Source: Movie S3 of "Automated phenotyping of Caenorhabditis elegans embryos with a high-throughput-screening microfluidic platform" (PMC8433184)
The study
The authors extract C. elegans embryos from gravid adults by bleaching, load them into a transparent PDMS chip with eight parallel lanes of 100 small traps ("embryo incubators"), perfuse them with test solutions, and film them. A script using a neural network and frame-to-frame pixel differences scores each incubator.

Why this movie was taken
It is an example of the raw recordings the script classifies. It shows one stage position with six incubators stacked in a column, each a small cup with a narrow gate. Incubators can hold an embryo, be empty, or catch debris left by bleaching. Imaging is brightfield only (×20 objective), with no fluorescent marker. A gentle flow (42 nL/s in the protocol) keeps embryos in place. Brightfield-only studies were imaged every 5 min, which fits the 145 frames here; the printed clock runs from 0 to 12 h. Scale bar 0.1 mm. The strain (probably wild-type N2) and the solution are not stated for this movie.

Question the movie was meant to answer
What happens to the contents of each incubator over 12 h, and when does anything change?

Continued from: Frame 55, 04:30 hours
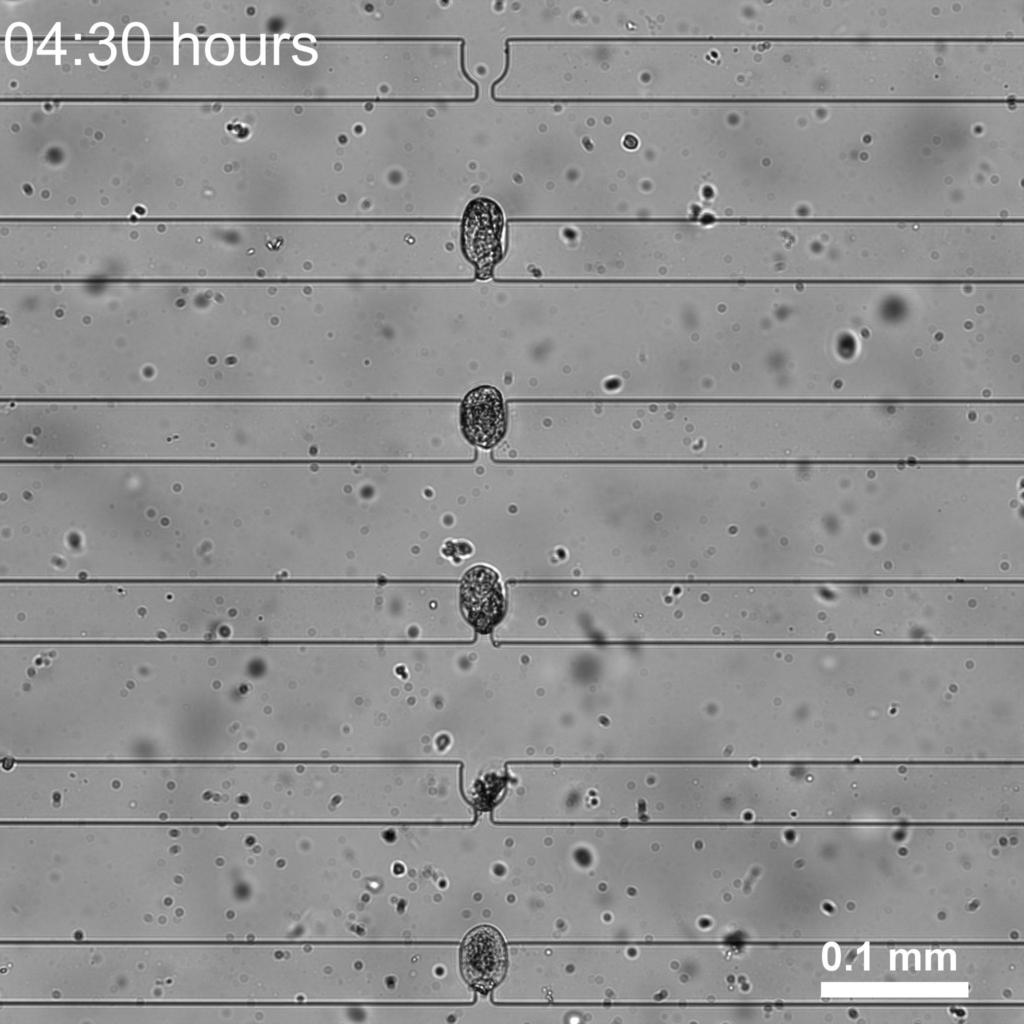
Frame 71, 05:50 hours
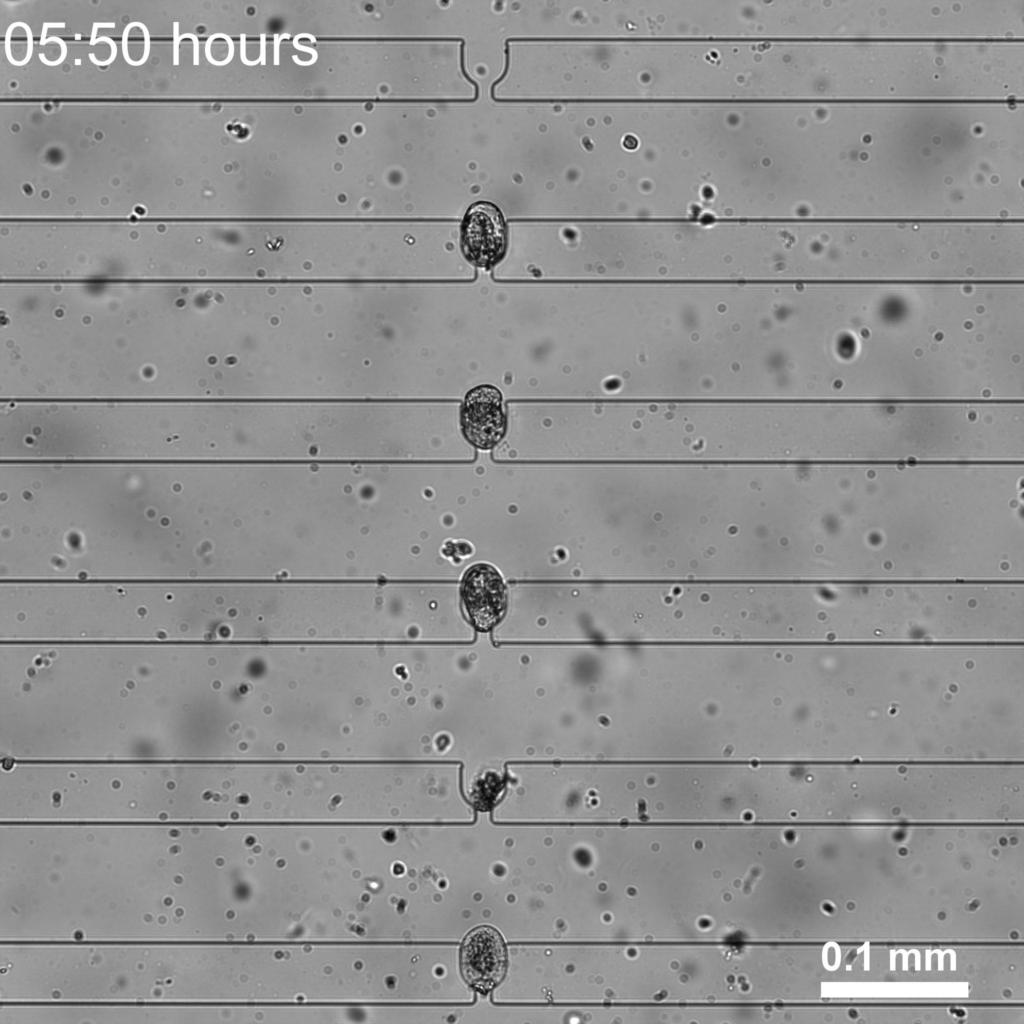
The second and fourth embryos are now probably folded worms moving by muscle contraction. In the fourth, pale boundaries between body parts keep changing, running lengthwise around 05:10 and crossing obliquely at 05:35. The second pulls its end out of the gate between 04:30 and 04:35, in the same interval that a deep cleft splits its body into two rounded lobes. That end was therefore its own body, probably withdrawn by a contraction. From 05:15 a lobe repeatedly presses the shell outward at the mouth end and the oval returns, so the shell is flexible. By 05:50 an arched boundary suggests a body bent back on itself. In other *C. elegans* work, elongation beyond twofold needs muscle contraction, which pulls on the epidermis through its attachments, so this movement probably helps to lengthen the body.

The third embryo now begins morphogenesis. A line across the body sets off a paler cap at the mouth end from about 04:50, and a dent forms beside it, clear by 05:50. This resembles the second embryo's notch some two to two and a half hours earlier. The bottom body keeps an unchanging granular core and pale rim, and the shell-less remnant only repacks slightly.

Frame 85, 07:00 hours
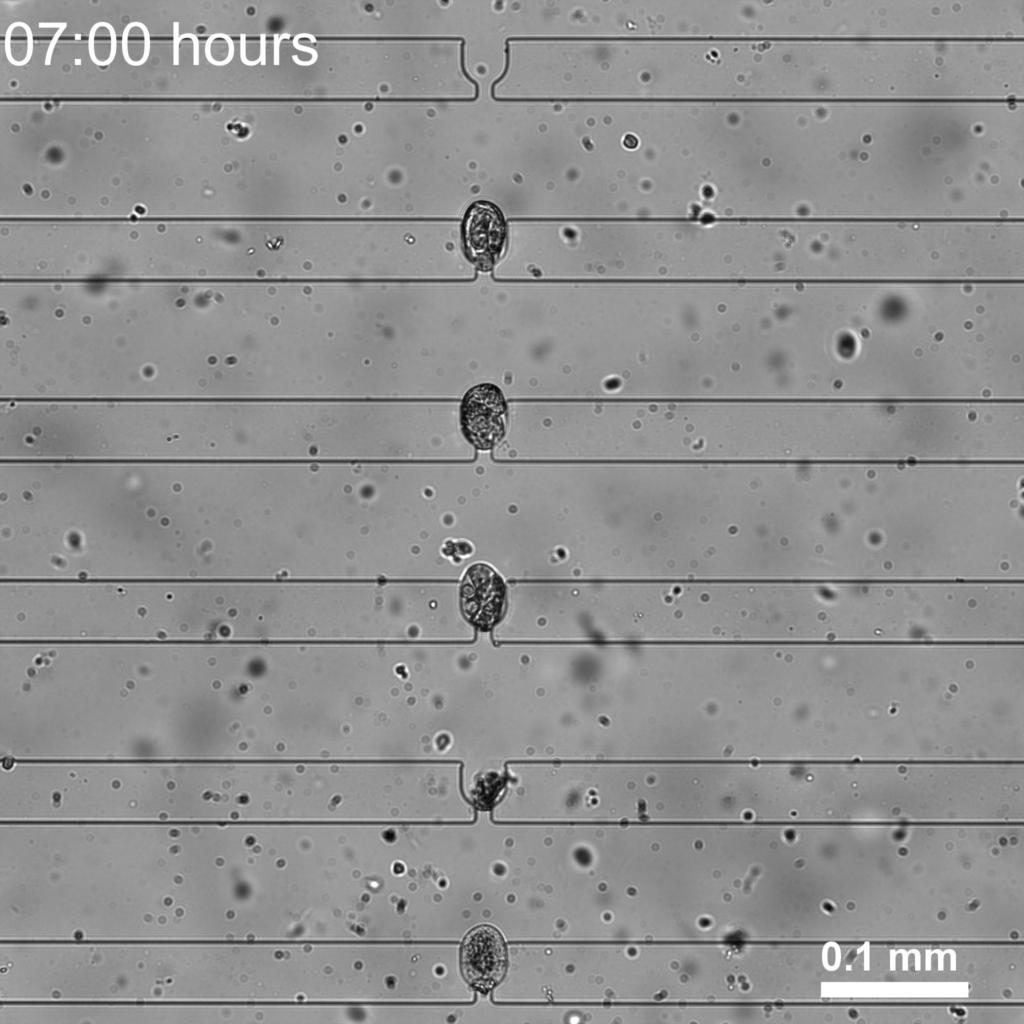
The second and fourth embryos are probably lengthening further while muscle contractions keep rolling their folded bodies inside the shells. In the second, pale gaps shift from one flank to the middle and back, a lobe presses the flexible shell outward at the mouth end around 06:00–06:20, and by 07:00 a narrow segment curves into a loop around the centre. In the fourth, sharp boundaries run lengthwise around 06:35, then obliquely and in branches. More and narrower body lengths seem packed into each shell, as expected between two- and threefold, though the folds cannot be traced well enough to stage them.

The third embryo is in morphogenesis. The dent beside its mouth-end cap deepens into a notch through 06:35, and from about 06:40 a pale cleft runs inward from it and crosses much of the body. Its granules are suddenly redistributed between 06:40 and 06:45, perhaps a first twitch or a turn, then change more slowly again. This resembles comma-stage bending leading into early elongation, two to three hours behind the second, as a younger embryo would be.

The bottom body still shows no change, and the shell-less remnant barely shifts.

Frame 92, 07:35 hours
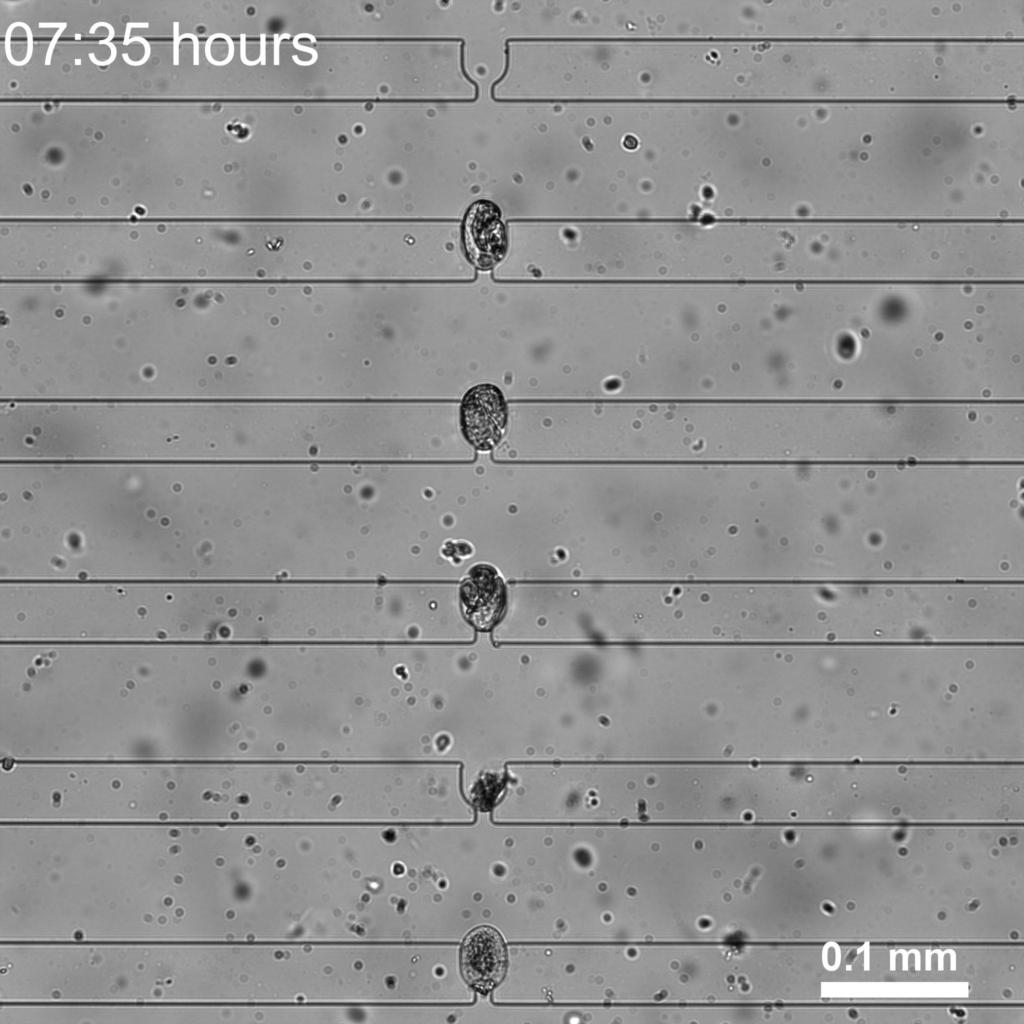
The second embryo is now probably close to threefold, a slender worm whose muscles keep driving it around inside the shell. A smooth, pale region lies at the end away from the gate at 07:10, along one flank by 07:20, and along the opposite flank at 07:35, while darker, granular body is packed beside it. The pale region may be yolk-poor head tissue sliding past yolk-rich gut, or fluid space opened as the body coils. There is no sign of hatching.

The fourth embryo also repacks almost every frame. A small rounded lobe at its mouth end at 07:20 gives way to an oblique fold by 07:30, then a dark curved lobe at 07:35, as a bending body would produce.

The third embryo keeps elongating. Its cleft swings from crossing the body toward running along it, and by 07:30–07:35 a pale oblique line reaches from the centre to the flank near the gate, probably the gap between two folded body lengths. Its granules are rearranged sharply in three successive intervals from 07:15, so its first sustained twitching probably starts here.

The bottom body and the remnant hardly change.

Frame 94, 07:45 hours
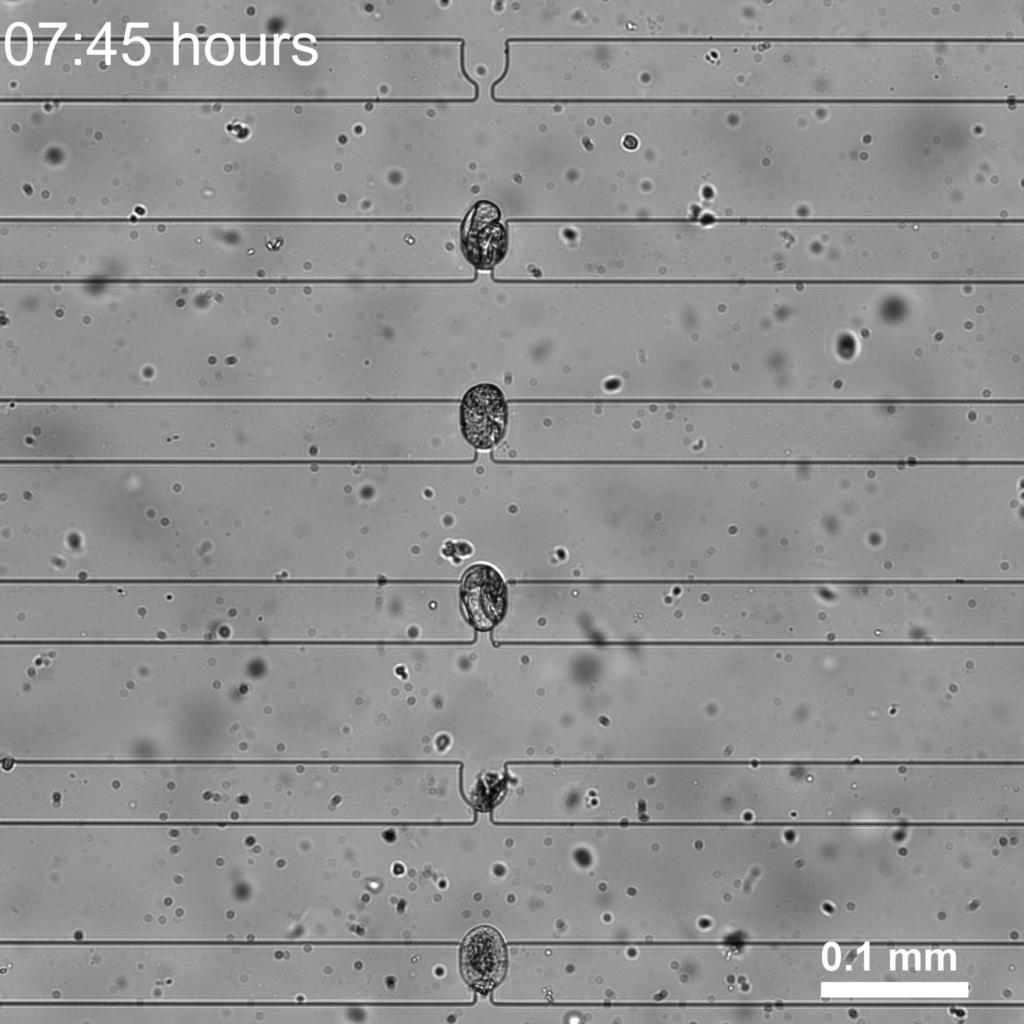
The second and fourth embryos are still being rolled and refolded by their muscles. In the second, the smooth, pale region that lay along one flank moves to the mouth end by 07:40. Five minutes later it is a rounded lobe with a sharp curved edge, while the granular body is packed toward the gate with narrow gaps running lengthwise. The defined edge slightly favours a bent, yolk-poor body part, probably the head, over a plain fluid space, but no pharynx is resolved. In the fourth, the dark lobe gives way to long, curved segments lying side by side, as in a worm doubled back on itself.

The third embryo's slanting line persists at 07:40, then by 07:45 becomes a branching cleft reaching the middle of the body. The change fits an early-elongating body that folds further and twitches, although one interval alone could also be a turn.

The bottom body remains static, and no shell has opened.

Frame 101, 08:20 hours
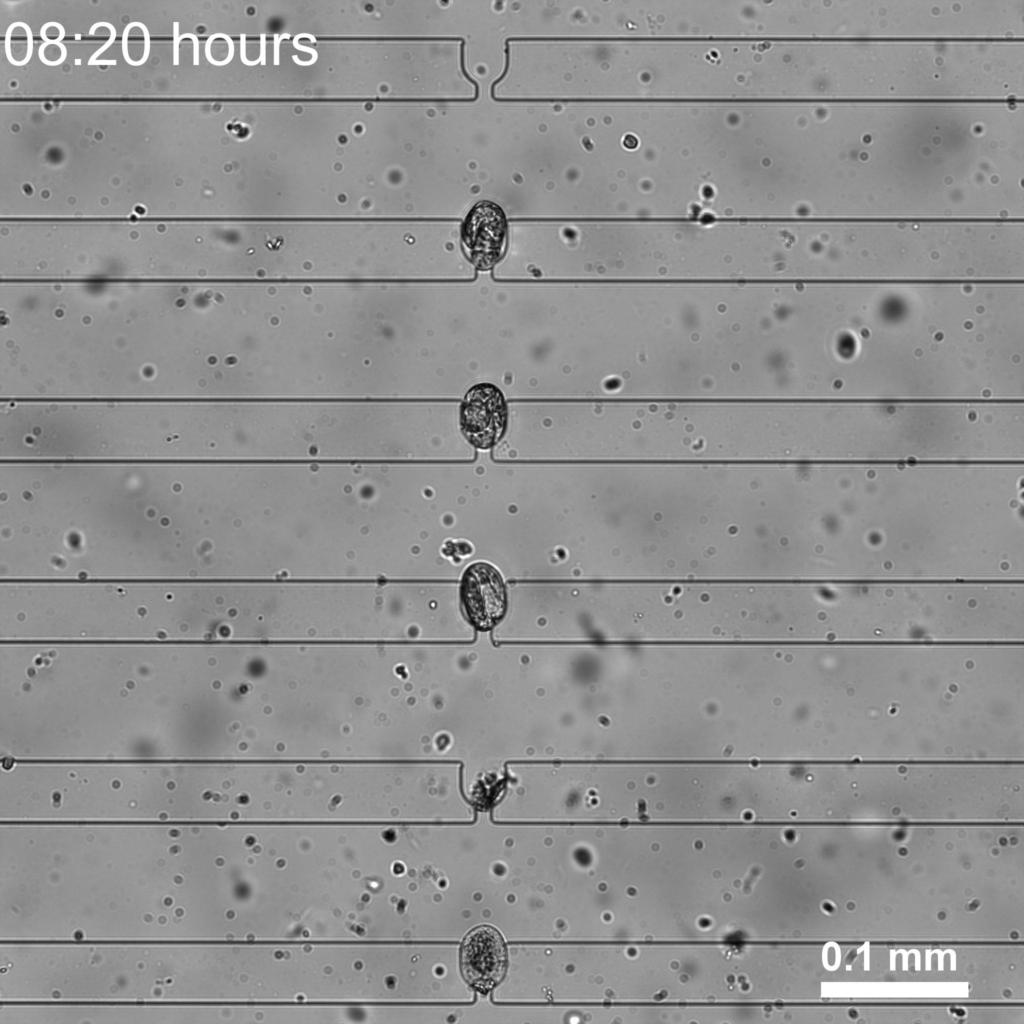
A free, hatched larva passes through the field. At 08:05 a slender worm about 13 µm wide lies doubled over in the previously empty top cup, its bend resting on the gate, one blunt, tapering end standing at the mouth and the rest reaching out of view. It is absent at 08:00 and gone at 08:10. It probably hatched upstream, lodged briefly with the flow, then left by the gate or back around the serpentine channel. So a hatched worm can leave a cup within ten minutes.

The third embryo is probably moving by muscle contraction. Its cleft shifts and breaks into coarse patches by 08:00, and by 08:20 a rounded, finely granular lobe lies against one flank, edged by a curved boundary, as if one body part were folded beside another. Its sustained movement, from about 07:15, comes nearly three hours after the second's and about three and a half after the fourth's first fast reworking. Later fertilization could explain this, since a hermaphrodite holds eggs of different ages.

The second embryo loses its smooth lobe by 07:50, then repacks until short bands cross the body near the gate. The fourth goes from crossing and branching boundaries to long segments side by side. Both remain enclosed. The bottom body stays unchanged.

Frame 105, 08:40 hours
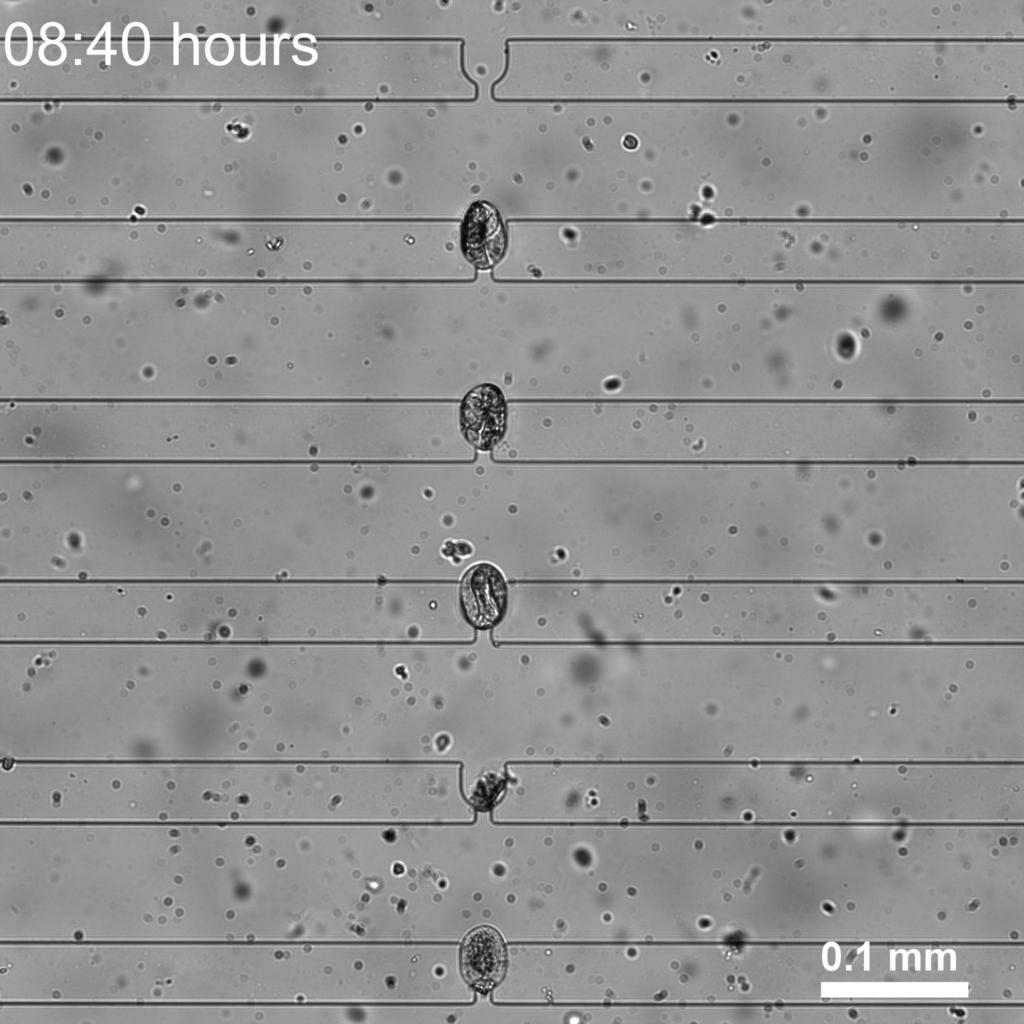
The third embryo is now probably moving its muscles continually, since its contents repack in every five-minute frame. Dark, granular body shifts to the mouth end by 08:25, a curved cleft borders it at 08:30, and by 08:40 a branching cleft runs from the centre to the gate. One passive turn could not give this sequence, so twitching and early elongation are better supported.

The second embryo keeps coiling. At 08:30 its body is packed toward the gate, leaving a clear, featureless cap under the shell, probably fluid space. By 08:40 dense granular body lies along one flank beside a paler, curved region. The cap suggests that some of the smooth regions I favoured as head were fluid.

The fourth goes from a rounded coil to a notched, lobed outline at 08:35, then to narrow parallel segments resembling a hairpin fold. Its smooth oval returns, so that bulge was not hatching.

The bottom embryo stays static.

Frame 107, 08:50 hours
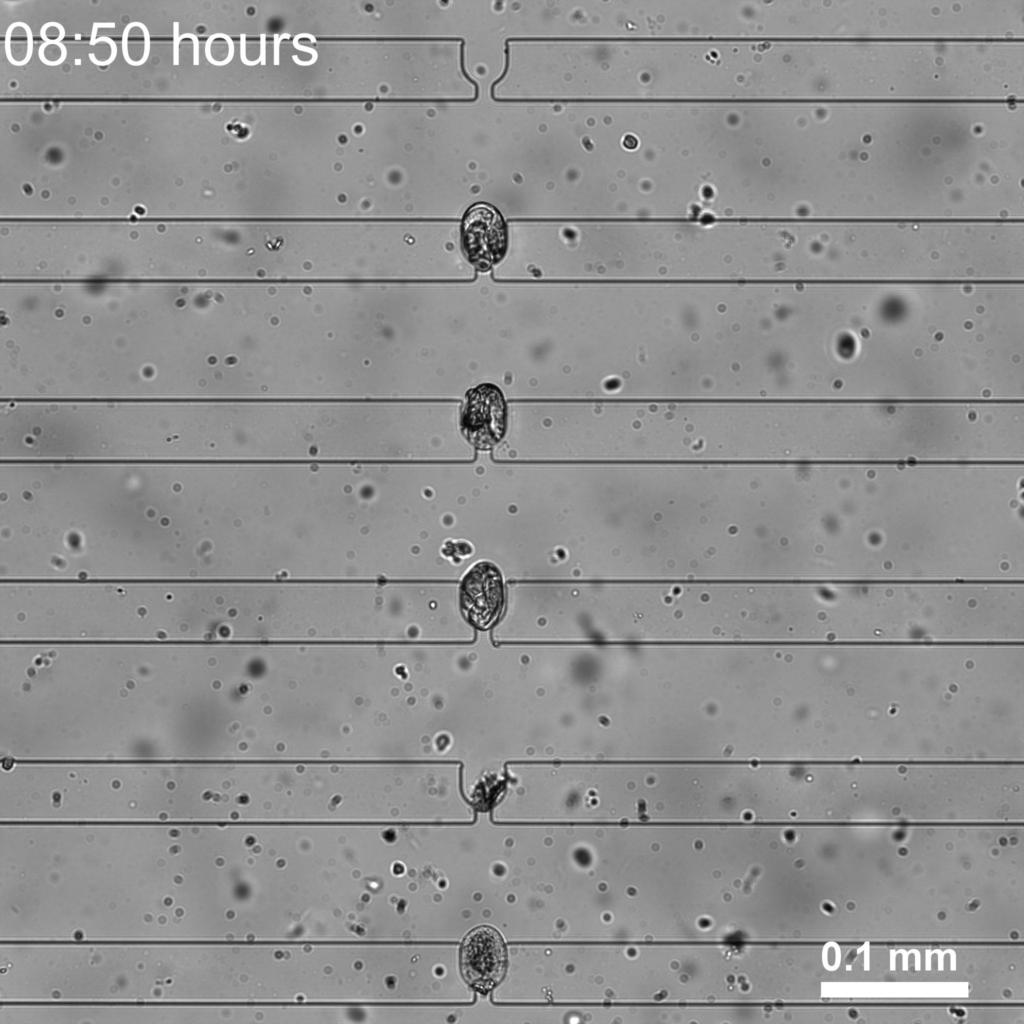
The second, third and fourth embryos keep bending and refolding by muscle contraction inside their shells. The second's body is packed mainly against the mouth end and one flank at 08:45, with fine boundaries crossing a pale area beside it. By 08:50 it has arched back, leaving a clear crescent under the shell at the mouth end and a small rounded lobe at the gate. The crescent's return after other arrangements supports fluid space that opens wherever the coiled body pulls away.

The fourth's parallel segments become a dark bend bulging at the mouth end at 08:45, with slender pale gaps along both flanks. By 08:50 long, curved segments fill the oval again, so this second transient bulge was not hatching either.

The third shows a dark central column at 08:45, then a notched flank near the mouth, with dark granular body on that side and a smooth, pale strip opposite. Such large bends fit an elongating, active worm, though its length cannot be measured.

The bottom embryo and the remnant stay unchanged.

